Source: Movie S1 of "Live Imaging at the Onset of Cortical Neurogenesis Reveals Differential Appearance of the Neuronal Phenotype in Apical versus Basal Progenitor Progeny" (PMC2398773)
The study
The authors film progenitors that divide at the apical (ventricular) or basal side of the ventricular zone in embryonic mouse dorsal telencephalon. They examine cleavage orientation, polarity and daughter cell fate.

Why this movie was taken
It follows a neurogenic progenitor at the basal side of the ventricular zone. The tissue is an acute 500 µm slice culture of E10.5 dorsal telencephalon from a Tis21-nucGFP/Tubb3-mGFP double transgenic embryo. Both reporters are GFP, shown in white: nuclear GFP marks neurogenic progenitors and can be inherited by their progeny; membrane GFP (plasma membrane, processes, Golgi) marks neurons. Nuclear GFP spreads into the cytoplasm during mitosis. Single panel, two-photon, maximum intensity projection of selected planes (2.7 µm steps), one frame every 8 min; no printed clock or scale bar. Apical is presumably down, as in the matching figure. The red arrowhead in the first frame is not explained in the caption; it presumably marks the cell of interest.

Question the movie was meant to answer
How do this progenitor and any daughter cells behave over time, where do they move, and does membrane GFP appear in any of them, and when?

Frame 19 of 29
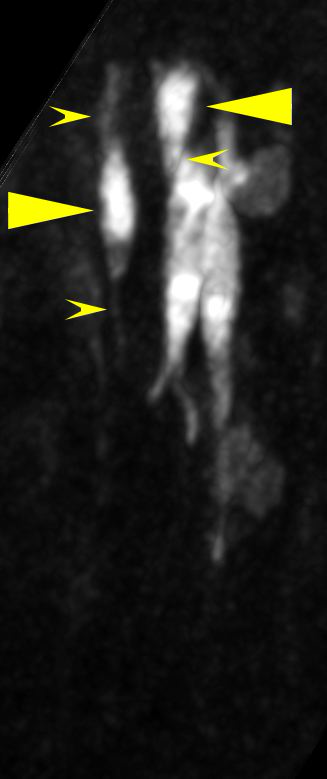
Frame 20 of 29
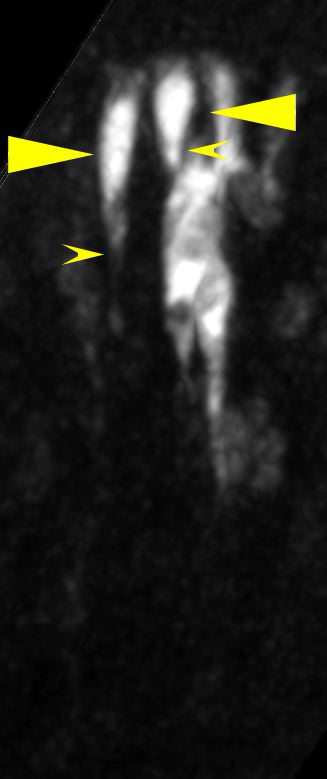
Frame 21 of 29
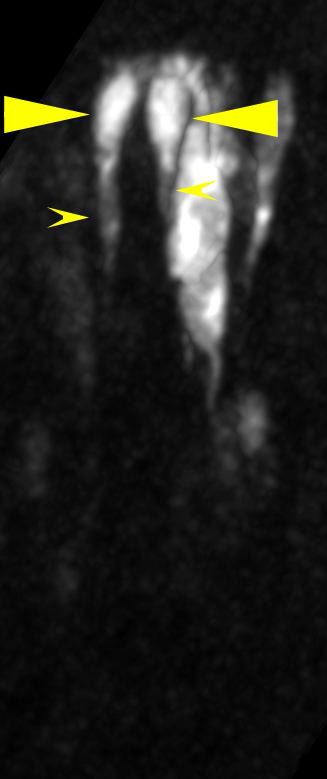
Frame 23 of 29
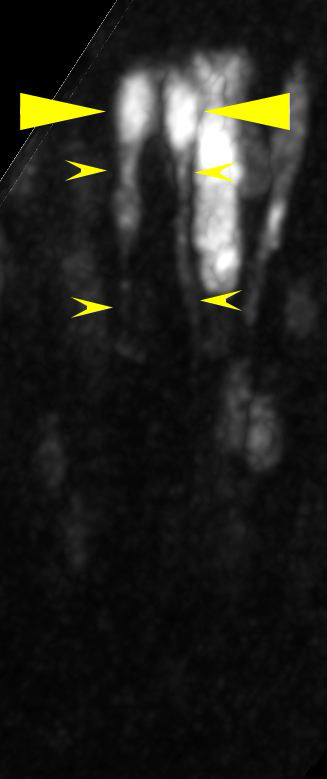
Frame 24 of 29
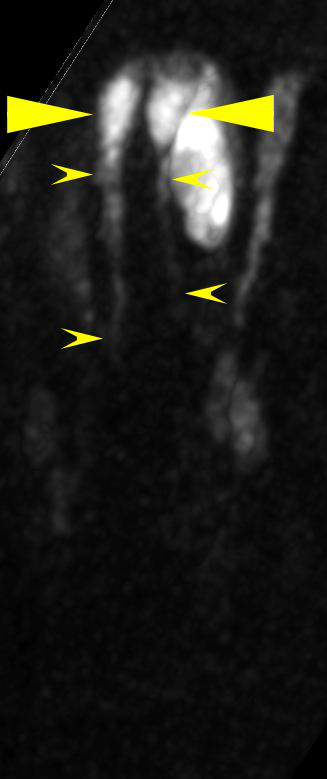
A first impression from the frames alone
The Golgi-like patch in the neighbouring neurons may switch from the apical to the basal side of the nucleus before the somata move to the pia. Seen: in frames 15-18 the brightest patches lie at the apical ends of both neuron bodies, at the root of the apical process. In frame 19 a second bright patch appears at their basal side. In frames 22-23 the dominant bright mass is in the basal half of the neuron group. In frames 24-26 the group moves quickly toward the pia. In frames 28-29 the remaining neuron has a bright cap basal to a rounded, dimmer, textured body. Known: in many radially migrating neurons the centrosome and Golgi sit ahead of the nucleus, and orienting them forward is linked to nuclear movement. Inference: these cells may invert their internal polarity on film, over about 30 min, shortly before translocating. My earlier notes followed the apical patches but did not connect the new basal brightness to the later move. Overlap of two or more cells, or bright membrane seen edge-on, could mimic a flip.

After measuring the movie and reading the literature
Golgi may change sides as neurons turn back
Among two young mouse cortical neurons that first move toward the ventricle and then turn back toward the brain surface, the bright Golgi-like patch of one appears to shift to the other side of its cell body around the turn, a behaviour the source paper already describes.

What could not be tested comes first. The claim needs each patch measured against its own nucleus. That worked only to frame 21; in frames 22-25 no nuclear minimum is visible, and single planes are not available. The completed switch is therefore inferred.

Newborn neurons in the early cortex can extend a process toward the ventricle, move that way, then return to the neuronal layer. The neighbours of the filmed sister pair do this: the lower edge of the group descends from y 187 to 341 px in frames 13-19, pauses, and climbs from 331 to 146 px in frames 22-26. Reference signal moves 16 px over the same climb, though it is noisy. No frames repeat.

While descending, each of two neurons has a compact bright patch at the root of its apical process. The reporter colocalises with giantin in fixed tissue (Fig. 2), so Golgi is a fair reading, untested in these cells. In the left neuron the gap between patch and dim interior shrinks from 54-59 to 29 px in frames 18-20. Its patch is at y 233 in frame 21, its old site has lost its saturated patch in frame 22, and a basal mass sits at 171 and 142 in frames 22-23. Basal movement of the group starts in frame 23.

Several measurements go against the first reader. A basal patch already coexists with the left apical patch in frames 18-20, possibly from a third overlapping neuron. The right neuron's patch is apical in frame 21 and lateral in frame 22. So a shift is plausible in 1 of 2 neurons, and 'flip, then move' is not shown for the pair. The basal-capped body in frames 28-29 is real but cannot be traced to either neuron.

One of four other movies gives a clean positive: in one neuron of Movie S5 the bright region changes from 20 px apical to 9 px basal between frames 23 and 25, before the fast climb. The other three could not be scored.

The source paper already states the idea. Figure S4A shows Golgi relocation before migration, and its legend says neurons changing direction do the same, as data not shown. Figure 4A shows these very neurons at 144-160 min but skips the turn. A comparable passage past the nucleus is filmed in basal progenitors (PMC4754753). What remains is one possible unmarked example; whether the right neuron moved before its Golgi relocated is open.

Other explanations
Overlap or identity swap: about 35%. The basal patch of frames 18-20 belongs to a third neuron or a process root, and the merged basal mass of frames 22-23 mixes cells. For: a dim rounded third body in frames 13-16, coexisting patches. Against: the apical patch itself shifts in frame 21 and its old site clears.
Edge-on or piled-up membrane as the apical process retracts: about 7%. For: processes shorten in frames 19-22. Against: the patch is compact before retraction.
Drift, focus, repeated frames or display scaling alone: about 3%. Against: checks.
The finding's full claim, that both neurons flip before moving, is a stronger version of the best explanation and is at about 10%: 1 of 2 neurons keeps an apical or lateral patch in frames 21-23.

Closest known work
Nearest: PMC2398773 (source; opened passages and Fig. S4): same reporter, region and stage; Golgi relocation before soma migration, and, as data not shown, in neurons that change direction. What is left as new is only that this movie may hold one such turning case in unmarked cells.
PMC4754753 (opened passages): in delaminating basal progenitors, live imaging shows the basal-most Golgi moving past the nucleus into the basal process. Same apical-to-basal relocation; different cell type and stage.
PMC4231986 (opened, abstract passage only): multipolar neurons reorient centrosome and Golgi toward the pia before resuming radial migration. Same principle; later intermediate zone.

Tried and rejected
Nucleus-relative tracking through the switch: worked in frames 18-21 only; no minima in frames 22-25. Repeated or spliced frames: none. Drift as the cause: rejected with a noisy reference. Single-patch switch: contradicted by coexisting patches in frames 18-20. Flip in both neurons: not supported. Row profiles include the basal sister at low y, so they were used only for the old apical site. S5 frame 32 failed segmentation (area 302) and was dropped; its threshold was fixed at 70 and soma area shrinks from 3,549 to 1,538 by frame 29 with dimming and includes process, so S5 offsets are approximate.

